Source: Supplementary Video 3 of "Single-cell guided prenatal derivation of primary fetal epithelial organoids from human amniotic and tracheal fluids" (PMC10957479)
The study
The authors culture living cells from human amniotic fluid, collected during pregnancy, in Matrigel to grow clonal epithelial organoids. They assign each line a tissue identity (small intestine, kidney tubule or lung) and test how far it can be matured.

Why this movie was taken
It is part of the description of lung amniotic fluid organoids (LAFOs) after proximal, airway-directed differentiation (14 days in PneumaCult ALI medium). It is a single-panel, greyscale, label-free transmitted-light view of a live organoid and its lumen; no fluorescent marker is used. The caption says high-speed video microscopy. The methods for high-speed recordings give about 178 frames per second, a ×20 objective and a ×1.5 magnifier on an inverted microscope; that these settings apply to this file is likely but not stated. About half of the 512 frames are repeats, so real timing is uncertain. No clock or scale bar is visible in the frames supplied. Donor and gestational age are not given.

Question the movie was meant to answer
Is there any movement at the inner surface or in the lumen of the differentiated organoid, and if so, where and of what kind?

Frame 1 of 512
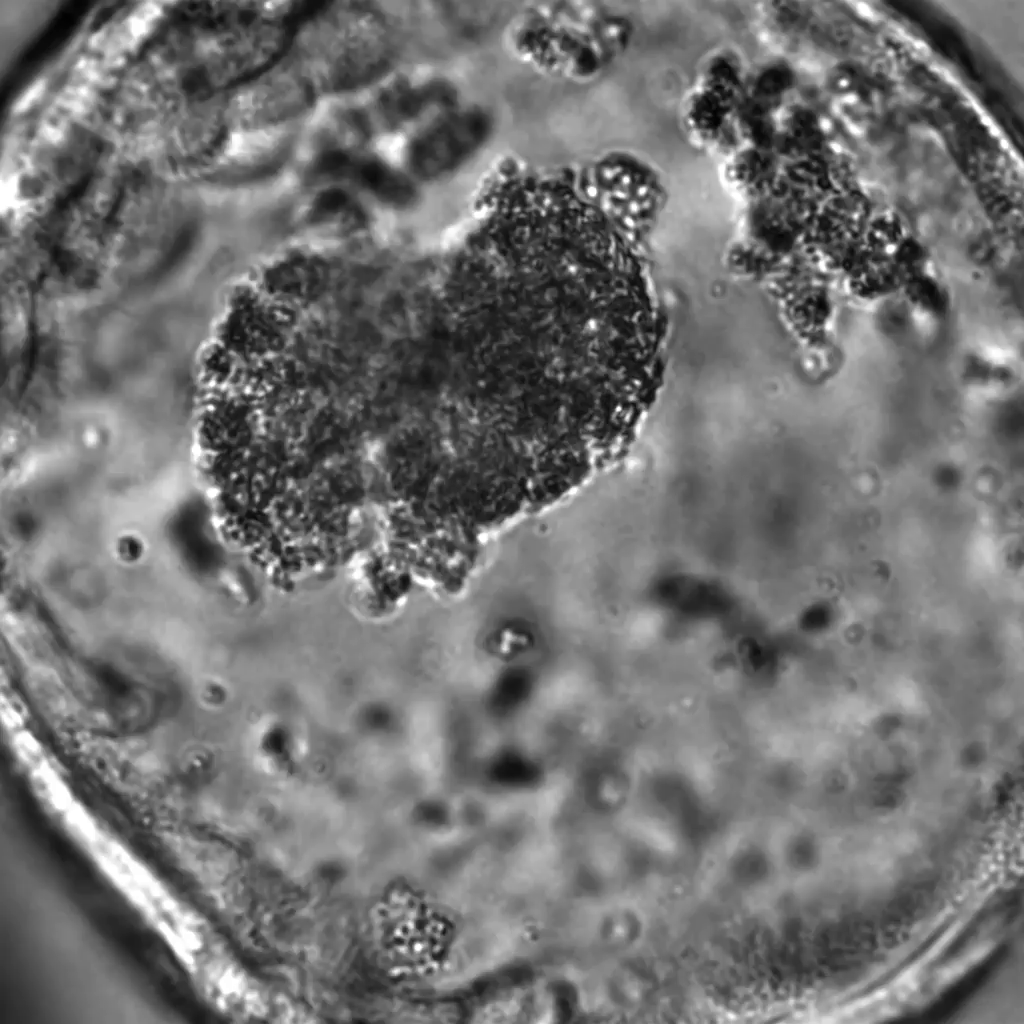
The organoid is a closed sac of fetal lung epithelium, grown from progenitors shed into amniotic fluid and then pushed toward an airway fate. Its wall runs around the edge of the field and encloses a wide, fluid-filled lumen. In organoids of this kind the apical cell surface normally faces inward, so any motile cilia should project into this lumen. In mature airway, multiciliated cells carry hundreds of cilia, whose dynein-driven strokes, typically around 5 to 20 per second, move fluid and mucus made by secretory cells. The recording asks whether these cells have built working cilia, which would show as rapid flicker at the inner surface or as moving luminal contents.

For now the lumen is loaded with material that could reveal flow: a large, dense granular mass, a second irregular clump, and scattered rounded bodies and small particles at several depths. These are probably shed or dying epithelial cells, perhaps held together by mucus, since a closed sac cannot clear them. The wall is finely textured in places, with a faint hair-like fringe on one flank, opposite the second clump, that could be cilia. A single unlabelled frame cannot establish that, or tell whether anything is beating or drifting.

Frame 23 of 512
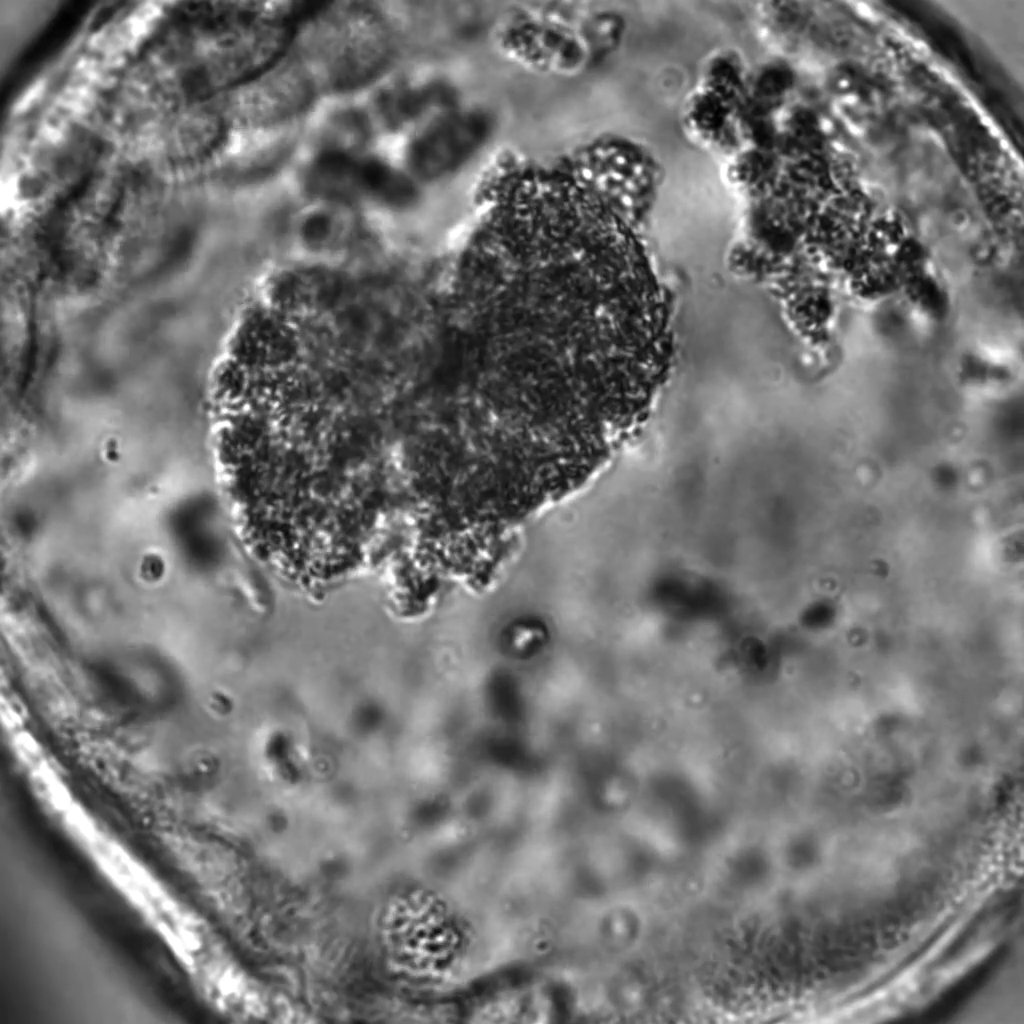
Cilia on the inner wall are beating, and the luminal fluid is circulating. Hairs on the fringed bulge lean over and straighten about every four frames while their bases stay put, and a second hairy patch, between that flank and the small granular body near the opposite wall, beats at a similar pace. Healthy human airway cilia average about 10 strokes per second (PMC7545929), so these frames are probably spaced more widely than 178 per second, which would imply over 40.

The flow carries the organoid's loose contents. The large mass turns about 4–5° anticlockwise while shifting sideways. Bodies between the mass and the fringed flank move down along that wall, those beyond the mass's lower edge move across, and the small cluster at the opposite end moves the other way while tumbling. The wall and second clump stay put, so this is not stage drift; the clump is probably attached to epithelium or held in mucus. Motion is weak among bodies far from the fringed flank, suggesting an uneven drive.

Such an orderly loop beside beating hairs is neither Brownian motion nor settling, and the cilia are its likeliest driver.

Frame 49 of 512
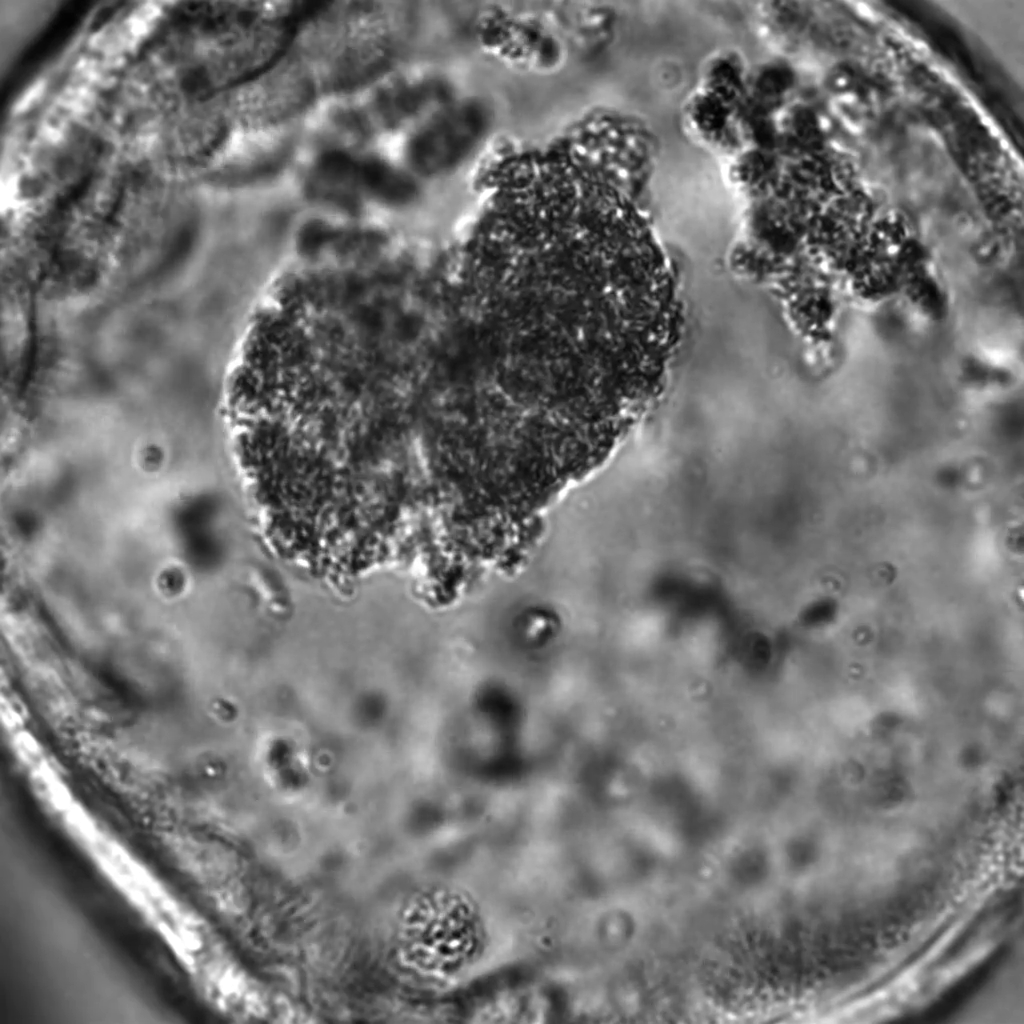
The luminal flow persists, and the large mass is still being carried anticlockwise. It turns by roughly another 5°, its lower lobes swinging across while its vesicle-studded end moves away from them. It also seems to roll in depth: dark rounded parts appear along the notch facing the fringed flank, so the earlier picture of flat turning was too simple. Tilting in a three-dimensional flow explains this better than growth or contraction, as the outline is largely preserved.

The small free bodies beside the mass now travel mainly away from the fringed flank, and the granular body near the opposite wall slides along it, continuing the loop. The second clump stays fixed and bodies beyond the mass barely move, so transport remains local.

Fine bristle-like texture also lines a broad wall patch ahead of that sliding body. It flickers faintly, roughly once every four and a half to five frames, while the fringed bulge and the patch behind the body beat about every four or slightly faster. Ciliated cells are therefore not confined to one flank, and separate patches seem to keep their own pace.

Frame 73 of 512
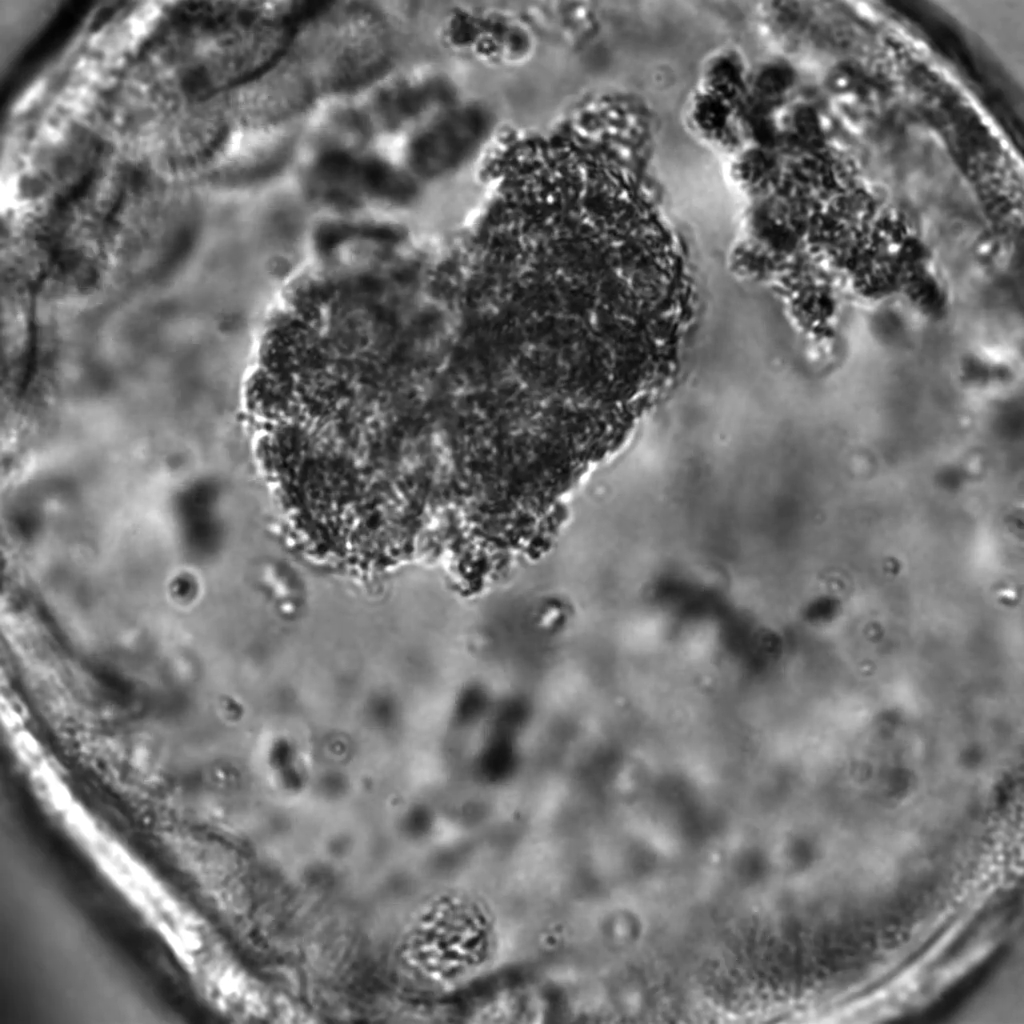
The luminal fluid keeps circulating in the same sense, and its reach is wider than I described. The small bodies beyond the mass, which I said barely move, now drift slightly toward the far wall, so the flow is weaker there rather than absent. The large mass turns roughly another 4° anticlockwise while shifting away from the fringed flank. It is still rolling: a rod-like piece at its notch comes into sharper focus. A pair of dark bodies below the mass separates into several lobes, probably as a loose aggregate tumbles in depth, since shear would turn objects as well as carry them.

The drift is steady only on average. Free bodies and the second clump rock to and fro about every four to five frames, close to the pace of the wall's hairs. At this scale viscosity dominates and inertia carries nothing along, so each return stroke should push fluid partly back, and net transport must come from the effective stroke moving more than the recovery stroke. The clump rocks but does not join the loop, which fits a tether. The hairs on the fringed bulge swing back and forth in the same frames.

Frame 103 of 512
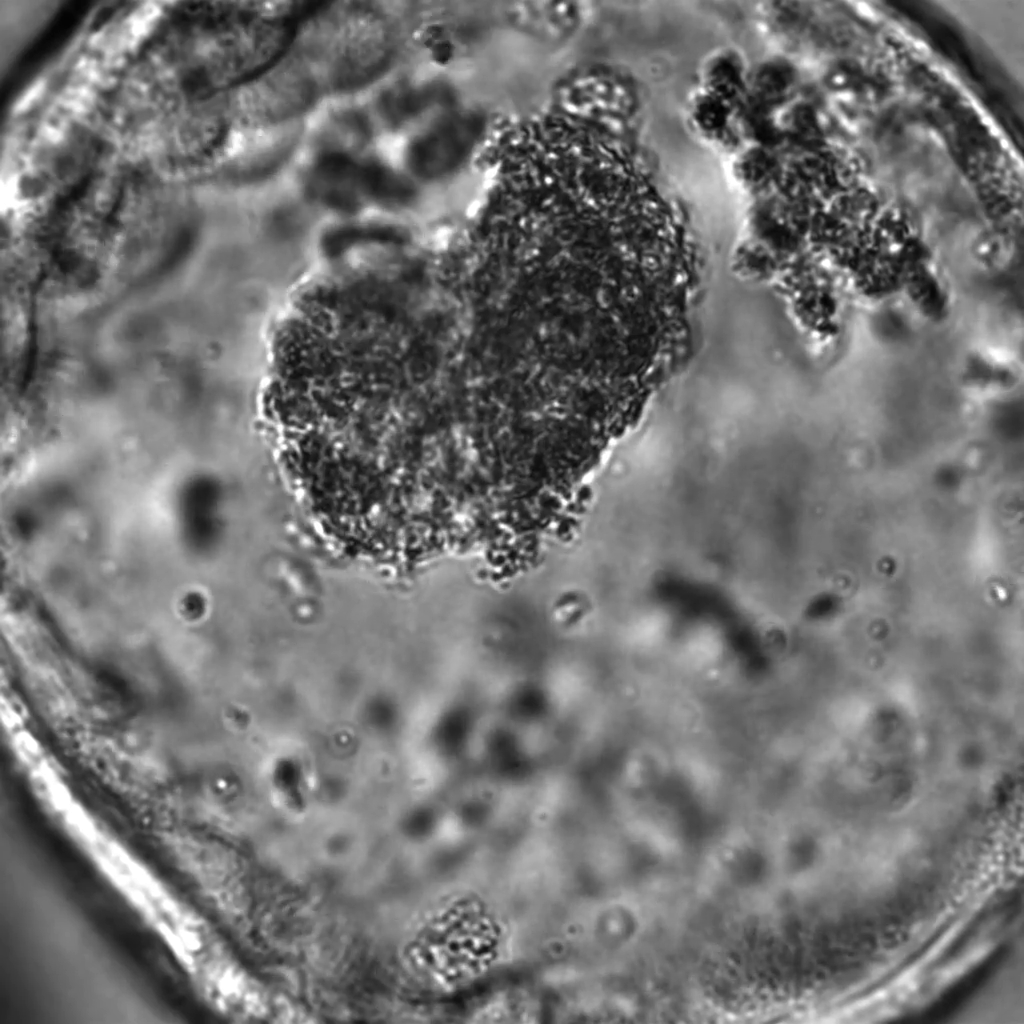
The luminal flow continues in the same sense, and it is clearly uneven. The small cluster at the upper end of the mass travels farthest, tumbling from broadside to end-on as it nears a bulge on the fringed flank. The granular body along the opposite wall creeps much less. If cilia drive the flow, fluid should move fastest close to the beating patches, whereas convection should slow toward a passive wall. The fast cluster therefore fits ciliary drive, though its depth relative to the hairs is unknown.

The large mass turns about another 5° anticlockwise, its lower lobes swinging away from the fringed flank while the notch barely moves. Its vesicle-studded end sharpens as it rolls, so its shape still reflects tilt. Near the far wall, two small bodies shift slightly back toward the lumen's centre, so the wallward drift noted earlier is not uniform, perhaps because flow varies with depth. The hairs stay rooted in the wall and keep beating, about every four frames on the fringed bulge and every five on the broad opposite patch.

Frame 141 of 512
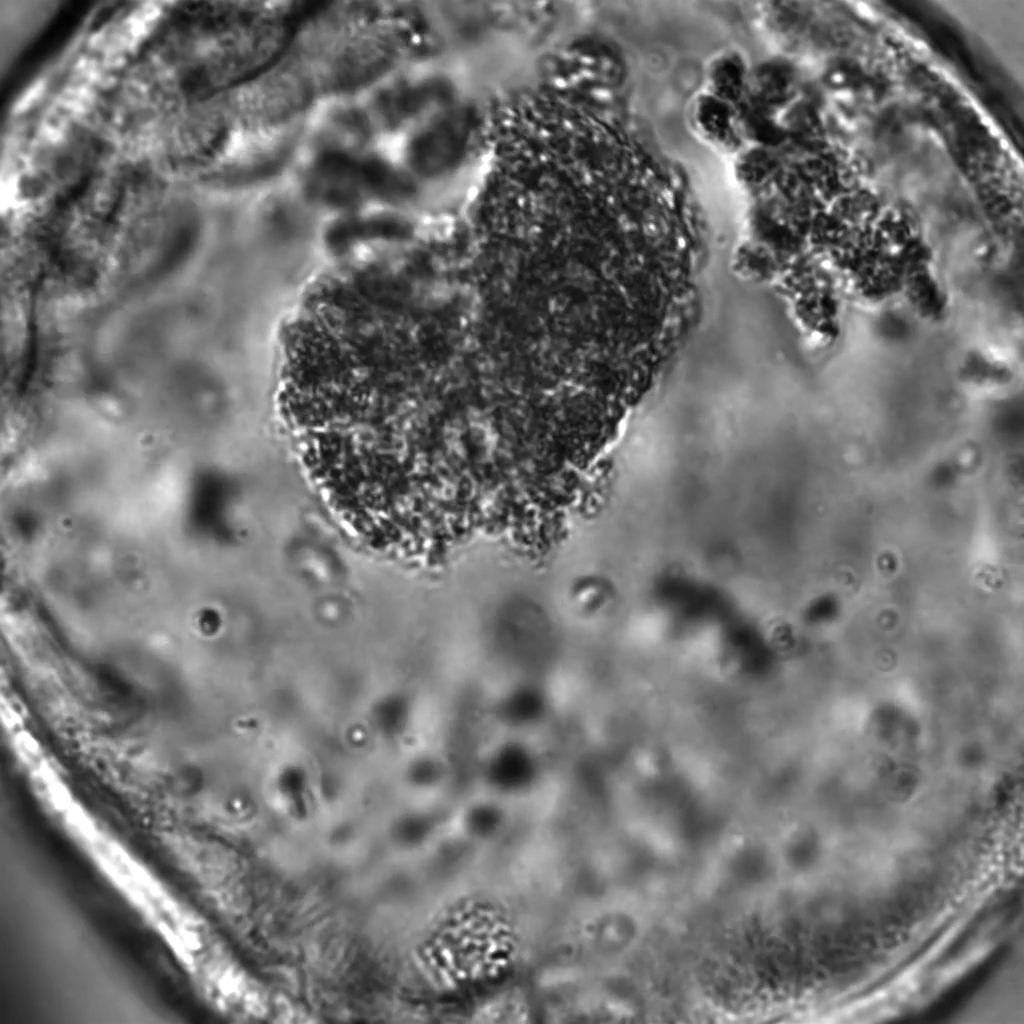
The flow still carries the large mass anticlockwise, by about another 5–6°, with its lower lobes swinging away from the fringed flank. Nearby free bodies move in step, and the granular body continues along the opposite wall. Bodies beyond the mass barely shift.

A quicker motion stands out below the mass. The blurred dark bodies there rock back and forth about once every 4.6 frames, while slowly rearranging and drawing together, so tumbling alone, which I first proposed, is not enough. Settling or convection should not shake one group at a regular pace. Beating cilia would, and the pace is slower than that of the fringed bulge, so a different patch, perhaps on epithelium above or below the focal plane, is probably the local driver.

The small cluster reaches the edge of a rounded bulge next to the fringed one. On the opposite wall the hairs sharpen and keep swinging: the patch behind the granular body beats about every 3.7 frames.

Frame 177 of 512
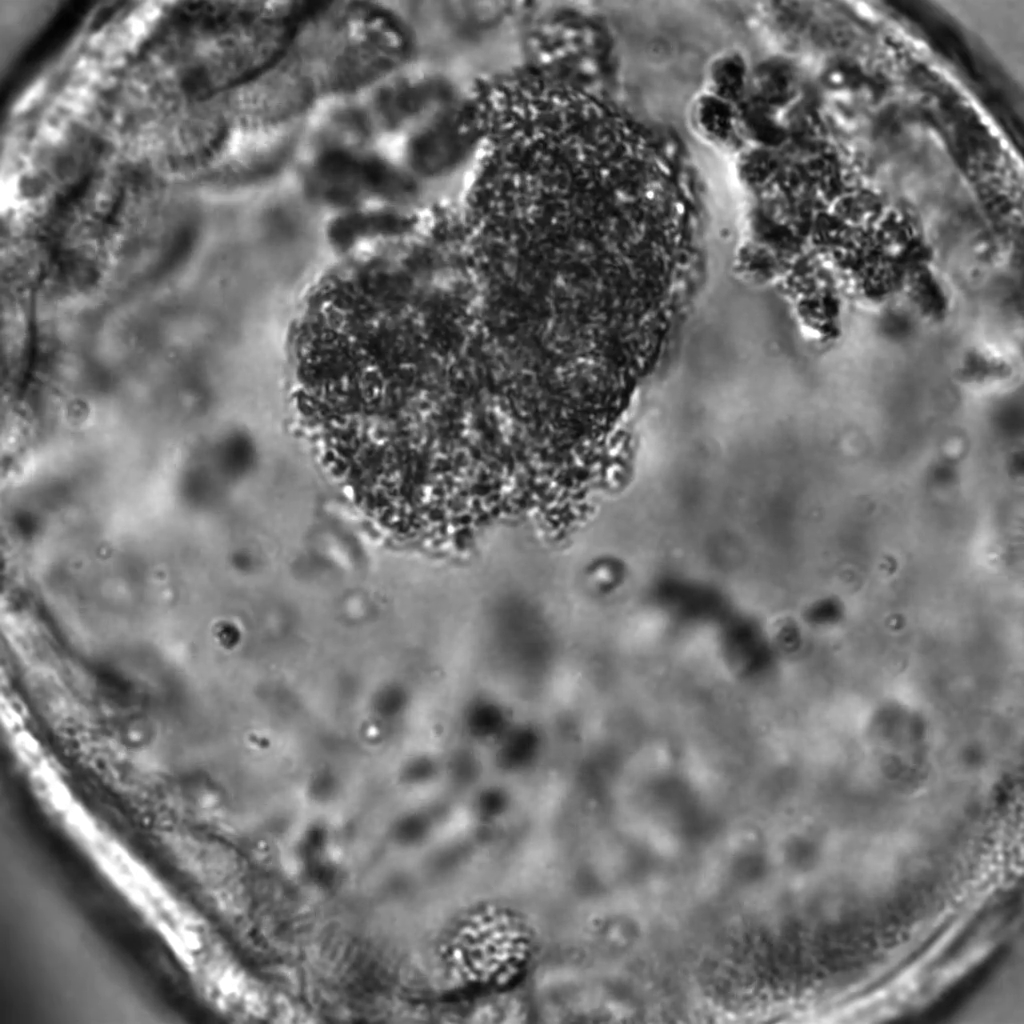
The circulation carries on, turning the large mass anticlockwise by about another 5° as its lower lobes swing away from the fringed flank. The small cluster is pushed over the tip of the rounded bulge and now shows a rounded profile. The double body nearing the opposite wall travels about three times as far as the granular body there and tumbles. It has entered the neighbourhood of the hairy patch there, and the signal around it pulses once every 3.7 frames, the same rate as that patch, so those cilia are probably shaking it directly.

Rhythmic motion also appears beside the fringed flank, where the region around a blurred dark body pulses about every four frames, like the fringed bulge. That body opens gradually into two lobes over several beats, one lobe moving against the downward drift of sharper neighbours; slow tumbling or a return current explains this better than a single stroke. The pair below the mass closes up again late on, while nearby blurred bodies barely move. Local beating thus adds a fast shake to the slower, sheared transport.

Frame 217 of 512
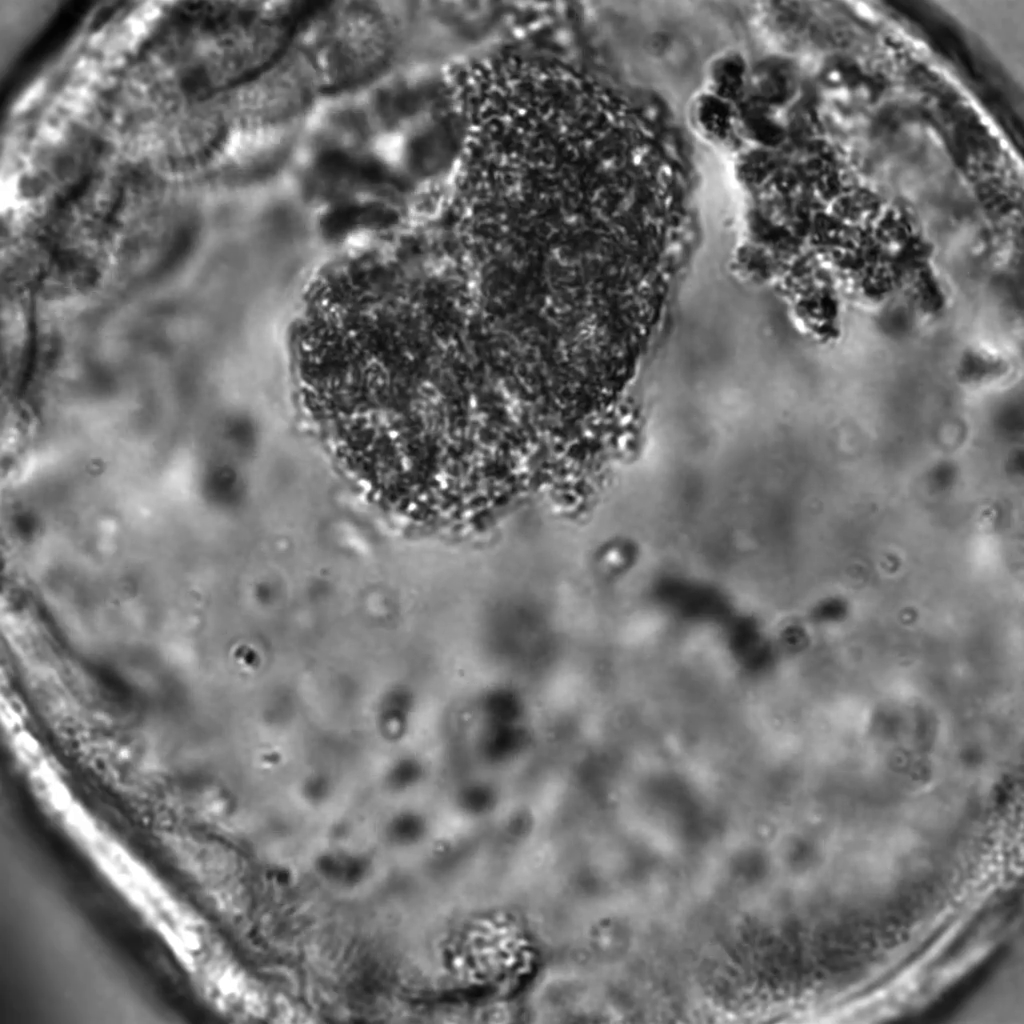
The luminal fluid keeps circulating at a similar pace, turning the large mass anticlockwise by about another 5°. Its lower lobes swing away from the fringed flank while its upper end swings toward it, past dark bodies at the notch that barely shift and are probably attached or in slower fluid.

Bodies nearer the fringed flank move down and inward, while those below the mass move mainly across, so the loop persists. The double body keeps travelling and tips from upright to lying along the opposite wall. The neighbouring granular body has almost stalled, perhaps caught by mucus or the epithelium.

The small cluster is not held at the rounded bulge: it is carried across the bulge's face, turning edge-on, into the cleft beside the fringed bulge. It is thus following the loop round toward that flank. The pair below the mass swings upright early, then largely holds that orientation while rocking about every 4.6 frames. The hairs on the fringed bulge keep beating about every four frames, close to the cluster's path.

